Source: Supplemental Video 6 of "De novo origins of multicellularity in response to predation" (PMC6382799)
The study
The authors kept outcrossed populations of the unicellular green alga Chlamydomonas reinhardtii for 50 weekly transfers with or without the filter-feeding ciliate Paramecium tetraurelia, then isolated clonal strains and compared their life cycles with the ancestral one.

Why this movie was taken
It is one of a set of time-lapses, one per strain, used to describe how each strain grows and reproduces asexually. The strain here is B5-05, from population B5, which was kept with the predator. It was grown in liquid TAP medium in a well of a 96-well plate; the methods mention no predators in this assay. Single panel, light microscopy at 200x, viewed near the centre and bottom of the well. No stain or fluorescent marker is described for these movies; the green is the algae's own colour. The methods give one image every 30 min for 72 h, but this file has 91 frames (about 64 distinct), so the exact timing per frame is unsure. No clock or scale bar is visible in the frames seen.

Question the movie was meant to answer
How do the cells of this strain grow, divide and release offspring, and how are they arranged relative to one another over time?

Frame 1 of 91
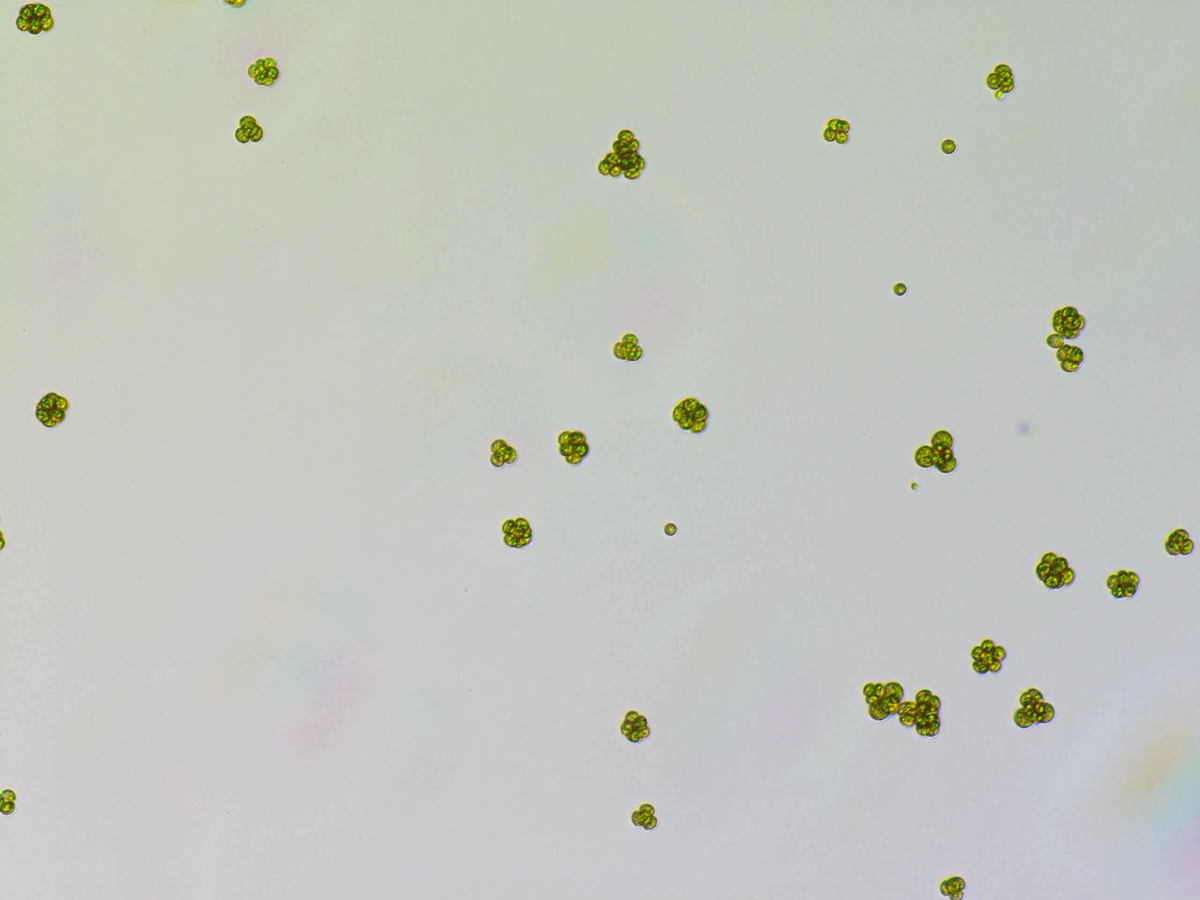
Chlamydomonas reinhardtii normally lives as single, biflagellate cells, each with one cup-shaped chloroplast that gives it its green colour. A cell grows many-fold in volume, then divides by multiple fission: several rapid rounds of division inside the mother wall yield 4, 8 or 16 daughters. In the usual life cycle the daughters secrete an enzyme that digests the mother wall, and they swim away separately. TAP medium supplies acetate as well as nutrients, so these cells can grow on both light and organic carbon. The time-lapse probes whether strain B5-05, from a population kept with a filter-feeding predator, still separates after division or keeps its offspring together.

At the start, most of this strain's cells are already in compact groups of roughly four to a dozen or more, with only a few isolated cells nearby. The rounded cells press against one another, and their lobed outlines lack an obvious smooth mother wall around the whole group. Some groups pair large cells with much smaller ones, which suggests that members divide at different times while staying attached. Retained walls or a sticky matrix probably hold them, but one frame cannot distinguish clonal retention from aggregation of separate cells; following individual groups through division can.

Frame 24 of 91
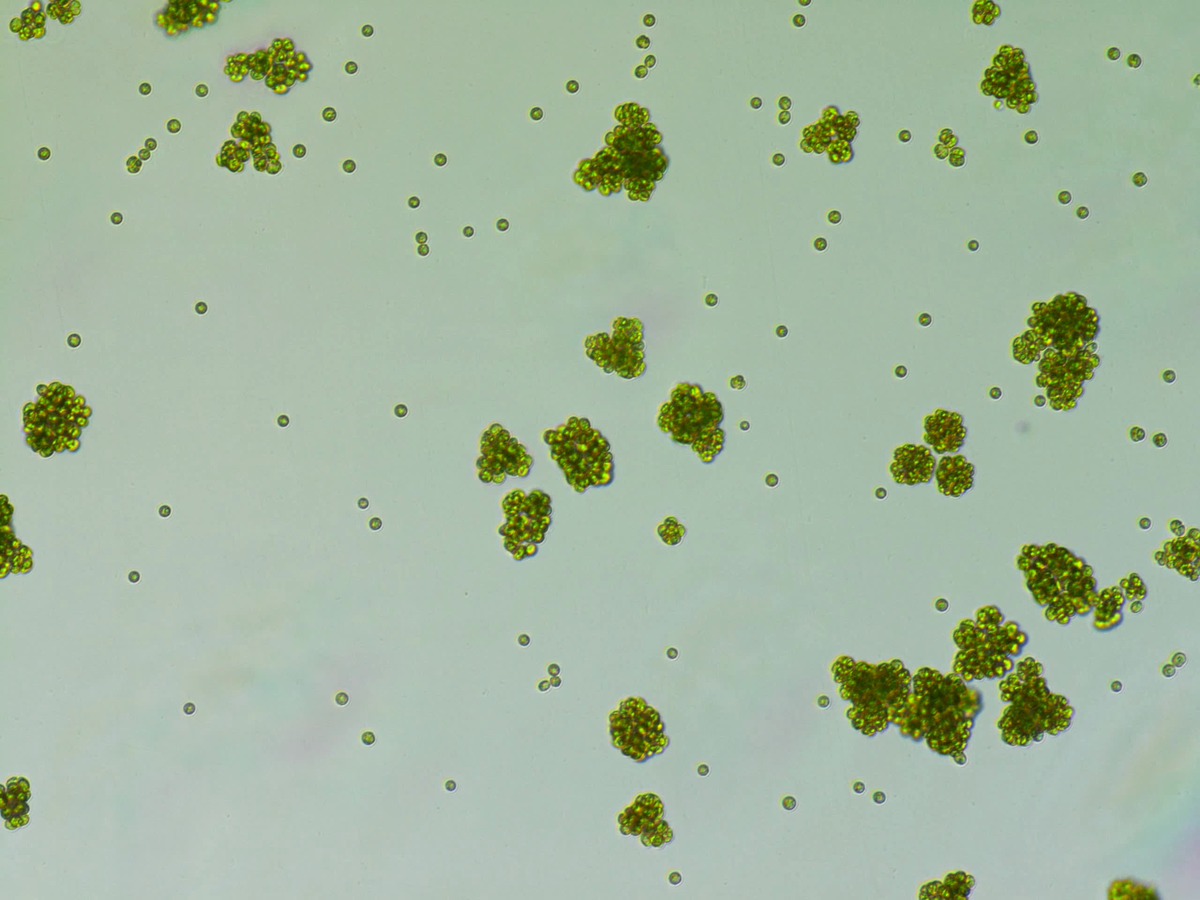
The groups are enlarging mainly by division with their offspring retained. They hold their positions while large members become tight bunches of small cells, and no visible stream of cells joins them. This favours clonal growth over aggregation, although neighbouring groups also expand into contact; algal cover doubles about every eleven frames. All three cells that began alone become bunches of four or more by about frames 14–18, showing that one cell can found a group.

Retention is incomplete, and release is visible. One of those three young clusters opens at frame 18, leaves two small cells at frame 19 and is gone by frame 20, so its whole brood dispersed. Another loosens into two clumps, while the third stays compact. In an older group, three large cells each divide into a rosette, and the rosettes draw apart abruptly between frames 15 and 16. A further group breaks into clumps and a few free oval cells by frame 19. Such sudden opening probably marks the loss of shared wall or matrix.

Small settled singles rise from almost none at frame 13 to about 70 by frame 21, then level off, so they arrive as one burst. They are probably daughters that swam before settling, though some may have come from outside the field. The strain therefore yields both clusters and unicells.

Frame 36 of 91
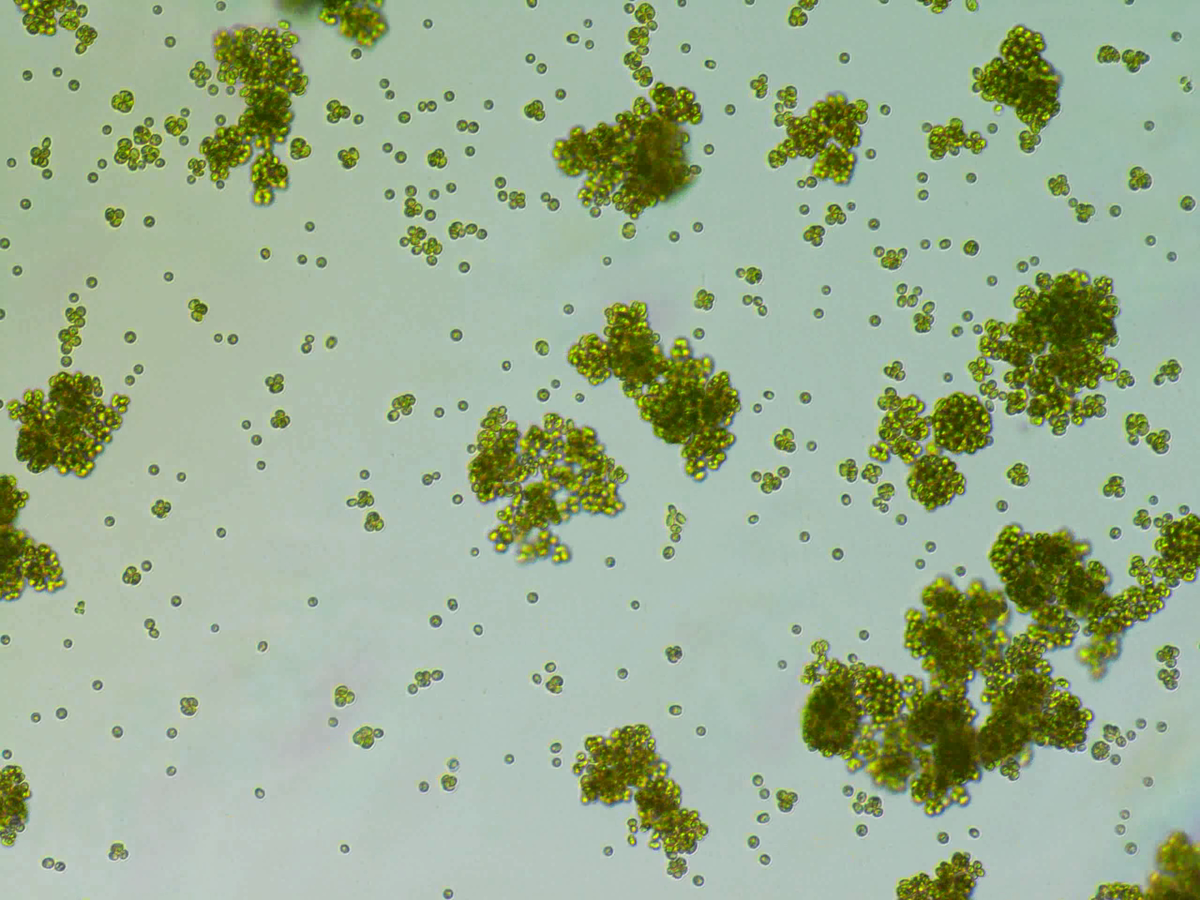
The settled single cells are now founding groups of their own. About two-thirds can be followed in place from frame 24 to frame 33, doubling in outline area, and many are bunches of about three or four cells by frames 30–34. Their daughters therefore stay attached after division. The unicell looks like a dispersal stage that rebuilds a cluster, as reported for released unicells of multicellular isolates from this experiment (PMC5790280).

Cohesion varies even between sister groups. Of the three rosettes that separated earlier, one loosens into smaller clumps from about frame 28, while the other two grow as compact balls. Local differences in mother-wall breakdown or matrix could explain this.

Between frames 34 and 36, a second wave of release begins. The smallest singles rise from about 15 at frame 33 to about 150, yet algal cover keeps growing smoothly, which argues against a longer gap in time. A cluster of a dozen or more cells, grown from one of the initial single cells, opens at frame 35 and is reduced to about six loose, mostly oval cells at frame 36, completing a cycle from single cell to cluster to release. Nearby compact clumps open into a loose, ring-like group. Young three- and four-cell bunches that can be followed stay together, so the new singles probably come mainly from older clusters, perhaps with swimmers from elsewhere.

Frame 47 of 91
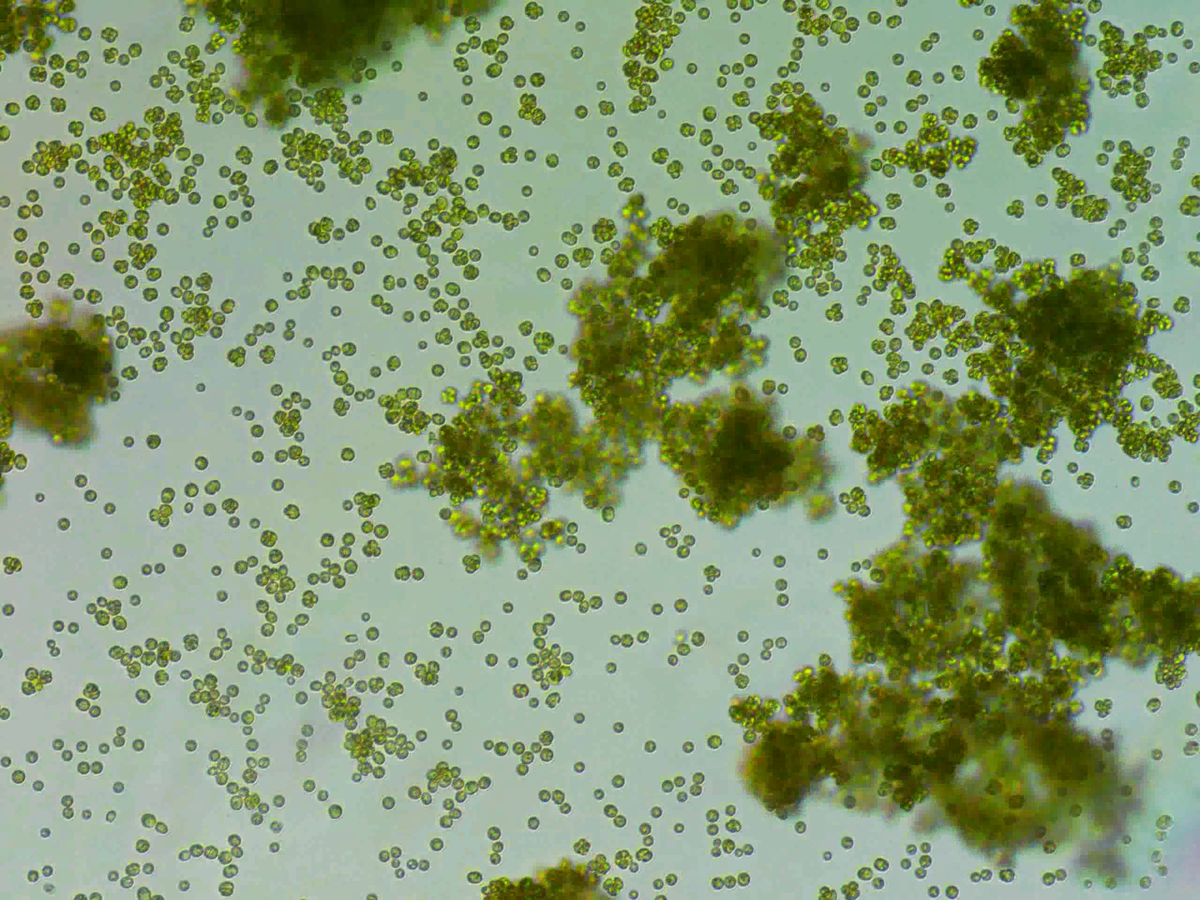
The largest masses are now built in two ways: cells keep dividing within groups, and whole groups drift together and adhere. Between frames 36 and 40 the cluster above the central pair shifts down against it, and the loose ring-like group joins them by about frame 43. The two compact balls meet the big mass and lose their crisp outlines. A large mass therefore need not be one clone. Contact may be enough to bind cells through sticky wall remnants or matrix, while gentle flow probably brings groups together.

The masses also thicken and darken, with parts rising out of focus, so they are growing in three dimensions. Inner cells probably receive less light, though acetate could still feed them.

Meanwhile, the release wave runs on until about frame 38, when the smallest singles peak near 250. After that they enlarge: small cells become fewer while medium-sized ones multiply, and more three- and four-cell bunches appear by frame 47. A few bunches that can be followed in place gain cells from frame 35 to about frame 40, so division with retained daughters continues among the young groups. Both life forms expand together.

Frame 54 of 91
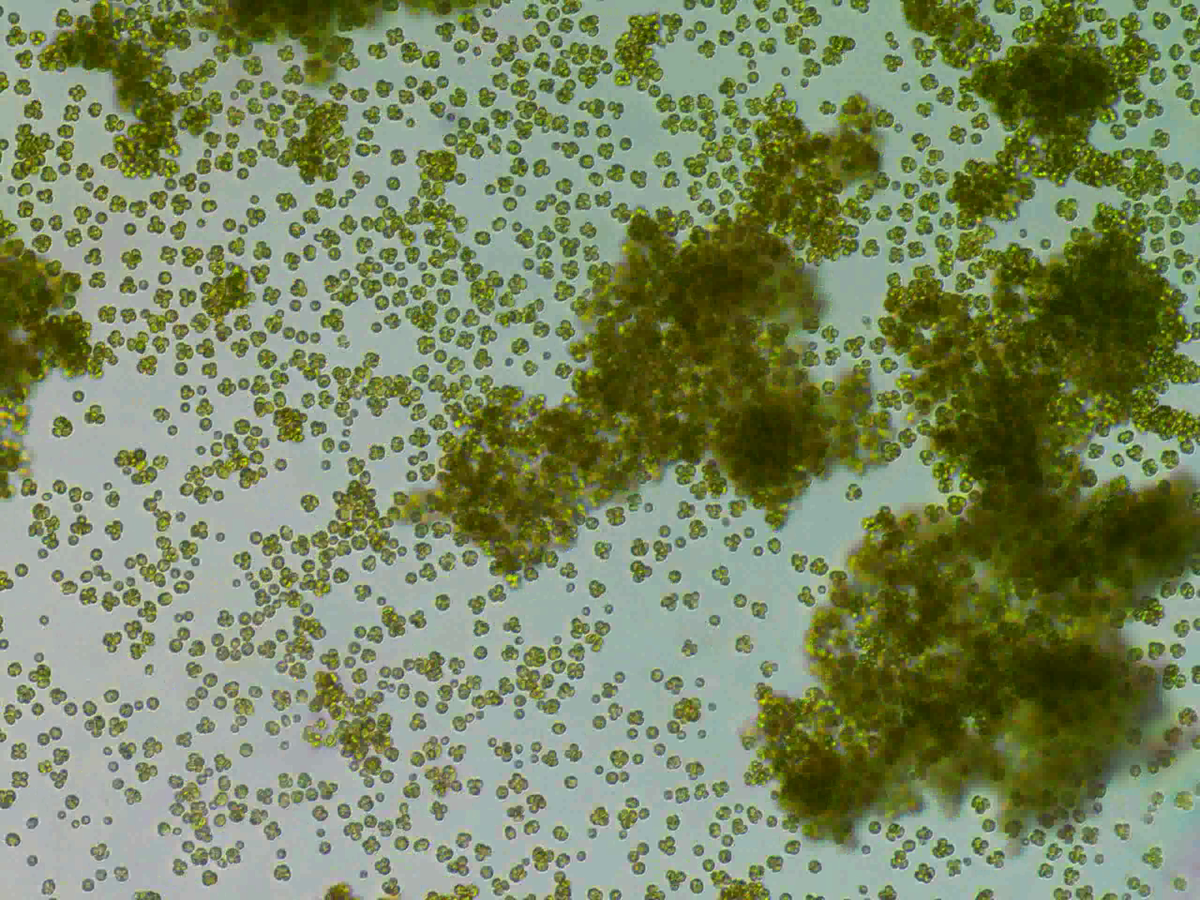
The settled single cells are now going through a broad wave of division. At frame 47 most of the scattered units were single round cells; by frame 54 many are lobed bunches of about three or four, with the shift well under way by frame 51. Four cells fit two quick rounds of fission in one mother. Such loose synchrony probably arises because many of these cells were released and settled at similar times, though a shared light cue is possible. Whether these are stable young clusters or broods still awaiting hatching is not yet clear, since remaining mother walls can't be resolved. The number of units also rises, so settling or shedding probably continues alongside division, and tiny single cells persist.

The large masses consolidate further. The gap between the two lower blocks narrows from frame 52 and is closed by frame 54, and the central mass also fills its notch. Shifting and rounding of whole blocks suggests adhesion and movement add to growth, although overlap in depth could exaggerate the fusion.

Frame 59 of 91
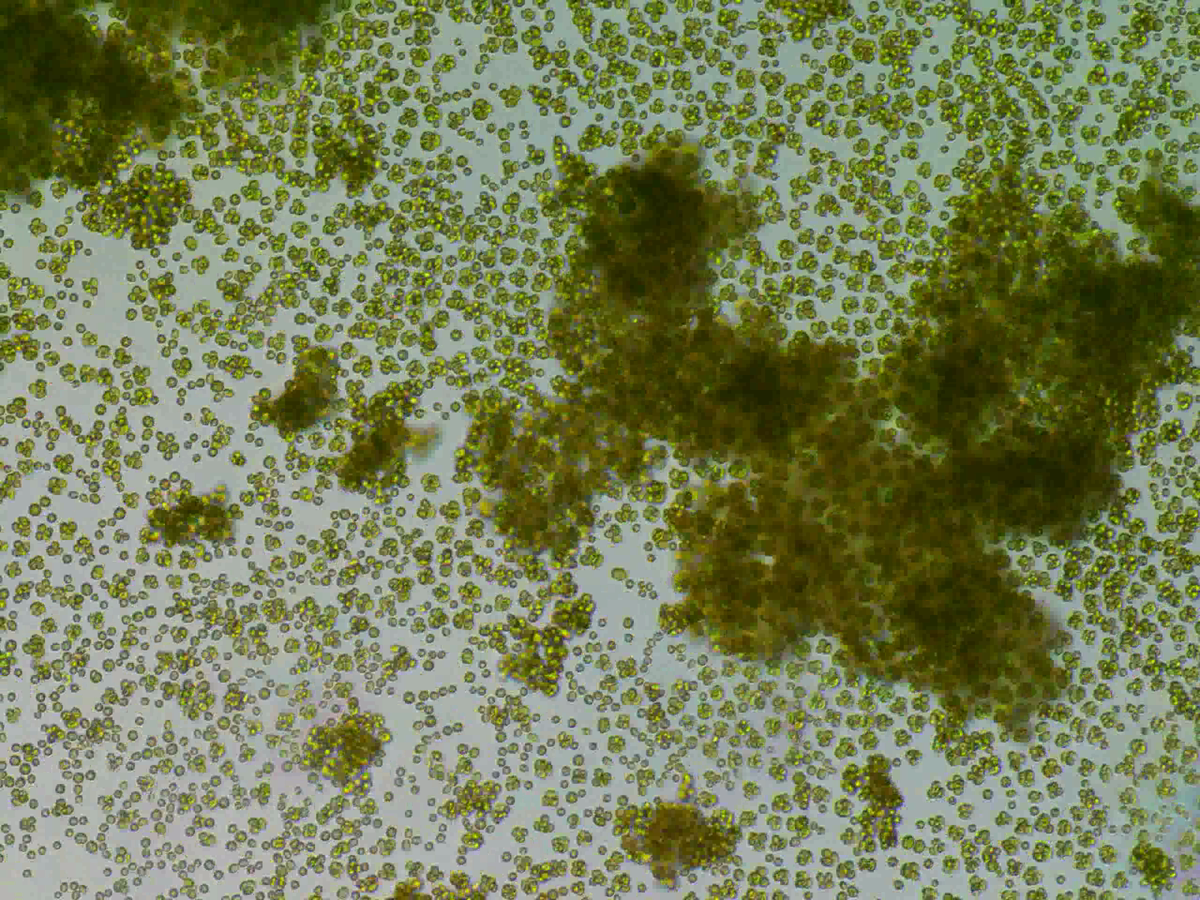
The big groups now merge mainly by moving as whole blocks. The central and right-hand masses are still separated by a carpet of small units at frame 57, then meet by frame 58, a jump too large for division alone to explain. They shift in the same direction by frame 59, consistent with adhesion, though shared flow or overlap at different depths could look similar. Cell growth adds material, while gentle currents in the well probably bring the masses together.

Joining is reversible at the edges. The lower-left arm of the central mass thins and loosens, and a separate clump lies below it by frame 59. Other compact clumps appear among the scattered cells and may be fragments or arrivals.

A third wave of release probably runs through the carpet. The smallest singles more than double between frames 54 and 59, right after the settled cells divided into bunches and about twenty frames after the previous burst, which itself followed the first by about twenty frames. The bunches counted as separate units fall in number, partly because crowding joins them, so some broods have probably opened, although no individual hatching can be followed here. Many three- or four-cell bunches nevertheless persist, so retention remains common.

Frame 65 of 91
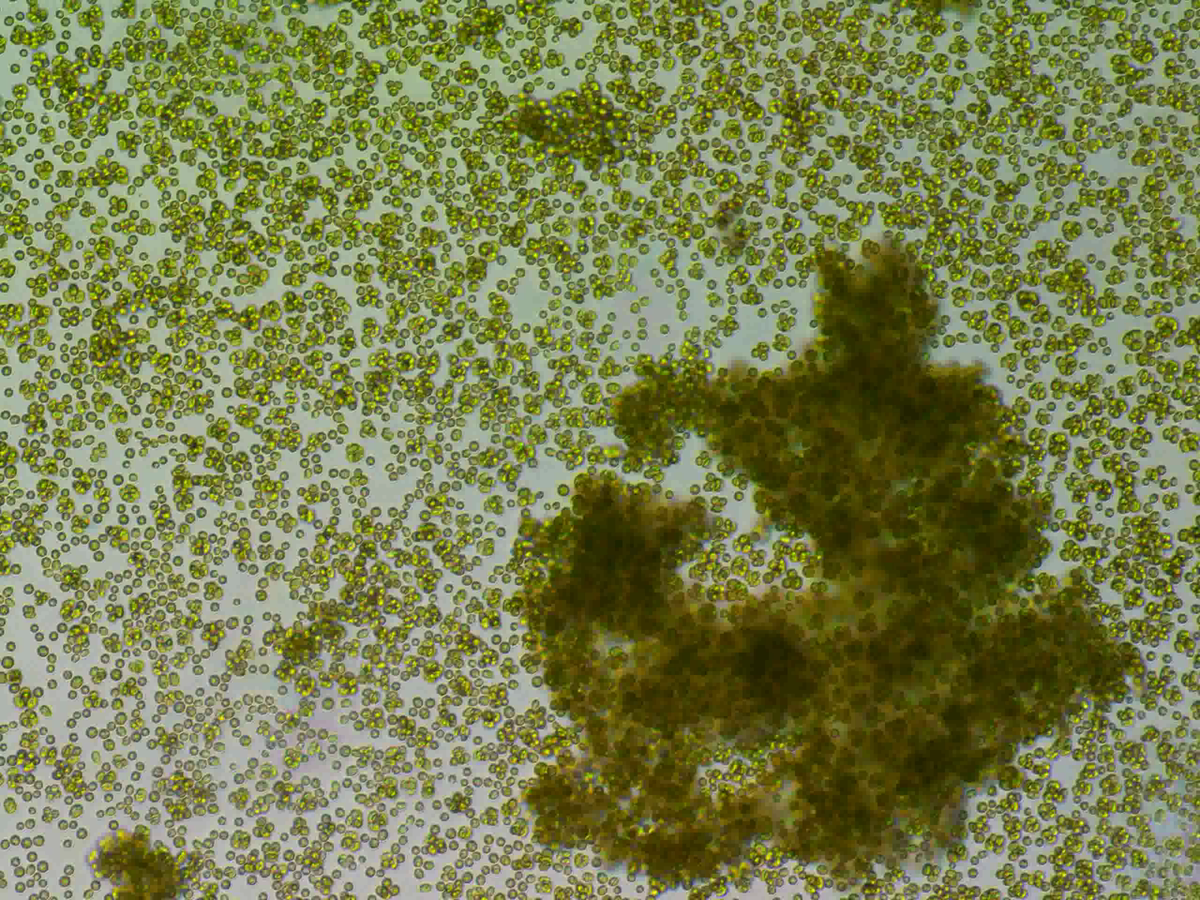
The merged mass now behaves as one cohesive but flexible body, which supports real adhesion between the central and right-hand groups rather than overlap in depth. Their junction survives as the cleft between their upper lobes narrows through frame 64. By frame 65 the mass has turned and its left arm has folded beneath it. The cleft survives as a pocket of small bunches. Sticky wall material or matrix probably lets blocks hinge without detaching.

Contact also builds smaller aggregates. Three clumps beside the mass link into a bent chain by frames 60–62, then drift and shorten together. Their shared motion suggests a slow swirl in the well rather than swimming by the groups, though flagellar activity can't be excluded.

Where a lobe sat at frame 64, a sparsely populated patch remains, so the mass probably displaces or picks up settled cells. Elsewhere the carpet thickens, with many bunches of three or four still intact and more small singles among them, consistent with continued partial release or settling.

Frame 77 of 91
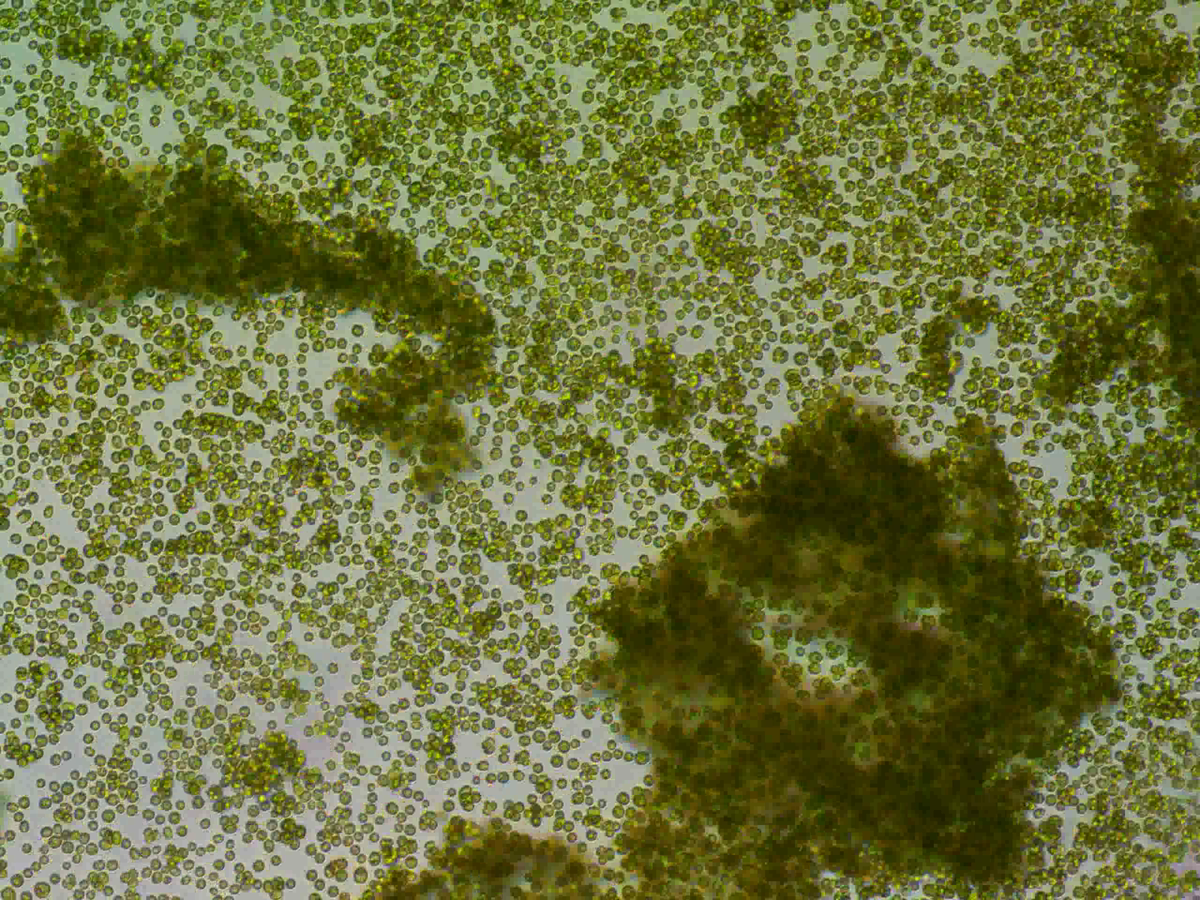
The merged mass is tightening into a more compact, perforated body, mostly by folding: its upper and left lobes close around the earlier cleft by frame 67, too fast for division to fill the gap. The opening narrows to a slit around frames 71–73, then widens again by frame 77 while the ring stays joined. The cells therefore form a cohesive, deformable network, probably held by sticky wall remnants or matrix.

Other large aggregates now enter the view from the upper left by frames 69–71 and from the right by frame 77. They are already thick, so they must have grown or assembled elsewhere in the well. By frame 77 one is a long band with a hooked tail, possibly clumps linked end to end, though individual groups can't be tracked with certainty. Their paths differ from the mass's, which favours local swirling over a simple shift of the view.

The carpet remains a mixture of singles and small bunches, with many singles now looking larger. Some have probably grown since release, with no clear new division wave.

